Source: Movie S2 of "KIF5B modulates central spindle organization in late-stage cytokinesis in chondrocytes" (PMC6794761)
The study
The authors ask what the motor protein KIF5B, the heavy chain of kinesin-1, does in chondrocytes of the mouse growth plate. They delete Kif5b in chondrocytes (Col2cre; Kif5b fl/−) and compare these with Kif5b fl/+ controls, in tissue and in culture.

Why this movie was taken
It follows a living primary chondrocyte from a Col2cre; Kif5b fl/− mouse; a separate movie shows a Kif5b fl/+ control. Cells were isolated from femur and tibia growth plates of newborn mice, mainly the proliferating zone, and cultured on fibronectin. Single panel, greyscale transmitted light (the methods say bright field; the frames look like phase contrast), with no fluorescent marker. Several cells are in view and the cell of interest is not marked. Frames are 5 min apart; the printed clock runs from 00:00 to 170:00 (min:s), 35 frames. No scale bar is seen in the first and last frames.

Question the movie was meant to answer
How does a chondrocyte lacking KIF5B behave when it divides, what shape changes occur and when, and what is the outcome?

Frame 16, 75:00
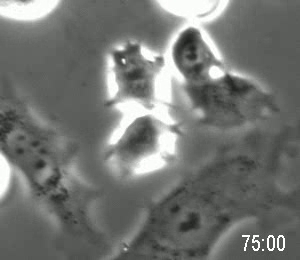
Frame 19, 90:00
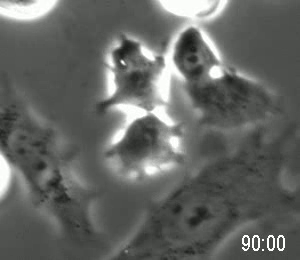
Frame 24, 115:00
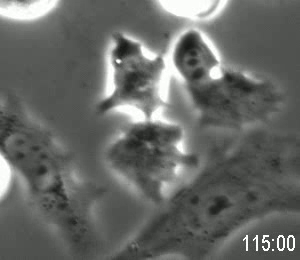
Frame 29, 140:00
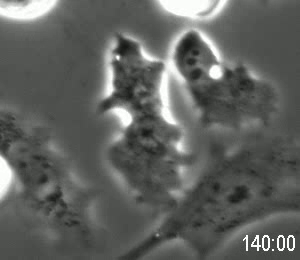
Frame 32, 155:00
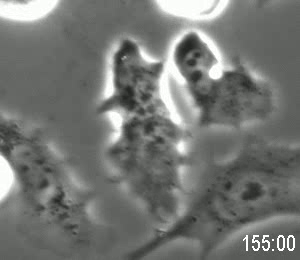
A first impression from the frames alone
The second half abruptly loses its tapered apex at 115:00, as if the bridge had been cut or slackened before the apparent merging. Seen: through 110:00 the second half tapers to a point at the junction. One frame later its edge there is flat and squared, and only a thin, pale-ended neck from the anchored half reaches it. At 125:00 a pale line still crosses the neck. Inference: sudden loss of the taper could be recoil after abscission. The later widening would then be one daughter protruding onto its sibling, or true refusion, instead of regression. Relaxed cortical tension, or a new protrusion beside an intact bridge, would look similar. This would change the verdict from failed cytokinesis to separation followed by re-contact.

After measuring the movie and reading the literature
Daughter cell loses its point before halves merge
In one dividing mouse cartilage cell lacking KIF5B, the pointed end of one daughter flattened within a single 5-minute frame while a thin connection stayed visible and later widened, which leans towards an uncut bridge reopening, although this movie cannot prove that the bridge was never cut.

The tests that would settle this, a tubulin or membrane label, cytosolic exchange and imaging every few seconds, cannot be run on this unlabelled 5-min movie. What follows concerns one cell.

The shape change is real. Having stayed within about 2 px for several frames, the apex edge of the lower daughter drops 6.5-7 px, roughly 2 um, between 110 and 115 min and becomes flat. Four thresholds and a gradient measure agree. The frames are registered and none repeats. The narrowest part of the link moves with the edge, from y=113 to y=119, and a pale line crosses it until 125 min. A neighbouring cell's edge could not be tracked as a null, so the step is abrupt only by this edge's own history.

A cut with recoil is not supported, though not excluded. A link is visible in every frame from 110 to 135 min. The anchored daughter does not pull back at 115 min at any threshold; its apparent forward creep depends on the threshold and is not counted. Internal landmarks keep separating across the step in 3 of 4 measurement windows and converge later in all 4; the fourth already falls at 115 min, which would suit an early release or a switched landmark. Part of the squared outline is a shoulder that had already spread. The larger event comes next: the neck goes from unresolved at 125 min to 16 px at 130 min and about 36 px by the end. I favour an uncut bridge that reopened (about 70%); cutting followed by re-contact or fusion holds about 17%, and tension or microtubule collapse as the trigger about 11%.

None of the three other movies shows the same step. The one control cell broadens its tapered daughter more slowly, by eye, while its neck stays thin and its nuclei stay 102-105 px apart. In one knockdown ATDC5 cell a tubulin spot remains at 130-138 min as the body becomes one, so merging with a bridge remnant present occurs in a related line.

The paper shows this cell as Fig 2d cell A and calls the outcome 'fused back'. The squared edge is visible in its 120' panel but is not discussed, and prior separation is not tested. Its other relevant figures and supplements do not show the step. Bridge tension, retraction after cutting and late bridge instability in Profilin-1-null chondrocytes are already described, and narrow bridges are known to be ambiguous by shape. What remains new is a minor detail of a reported event; the role of KIF5B in it is untested.

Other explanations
A. Abscission at 110-115 min with recoil, then re-contact or overlap (about 13%). For: a one-sided 7 px step in one frame; the pale line until 125 min; separation falling at 115 min in 1 of 4 windows. Against: no retreat of the anchored side at 4 of 4 thresholds, no gap, separation still growing in 3 of 4 windows, later broad widening. A cut on one side of the midbody, hidden in the halo, is not excluded. B. Abscission, then true membrane fusion (about 4%): needs two unseen events; no direct evidence. C. Loss of bridge tension or collapse of bridge microtubules with intact membrane as the trigger at 115 min (about 11%). For: weak midbody tubulin in mutant primary cells (Fig 6b). Against: convergence mostly starts at 125 min; no tubulin label here. D. Halo or display artefact alone (about 2%): the step survives every threshold and the gradient measure, though neck width is halo-limited.

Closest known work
Nearest: PMC6794761 (source, opened): same cell, reported as fusing back; only the timing and shape of the 115 min step is extra. PMC9730121 (review, passages opened): bridges are under tension, laser cutting causes retraction, HeLa daughters stop separating about 10 min before abscission and then approach each other; Profilin-1-null chondrocytes show post-furrowing bridge instability and binucleation. Same: late bridge failure in chondrocytes, separation turning to approach. Differs: here approach accompanies widening, with no bridge label. PMC5823655 (passages opened): tension-driven abscission versus regression in fibroblasts; notes that a narrow bridge often leaves divided, ingressed and regressed states hard to tell apart. PMC4891019 (listing only): chrysotile-induced regression. Bottcher 2009 known only through the review. Left as new: a minor shape detail in one cell.

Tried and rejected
Optical flow: off-cell regions reached 0.5-0.8 px/frame; not used. Neighbour-cell edge as a null for abruptness: tracking failed, steps to 25 px. Control flank scan: too patchy for a matched step. Left-margin reading (126 to 114 px at 115 min): noisy, not used. Anchored-tip advance: depends on threshold, dropped as positive evidence; only the absence of retreat at 115 min is kept. Edge scans after 130 min fail once the halo goes. Landmarks are unidentified texture, not proven nuclei. Scale is approximate.

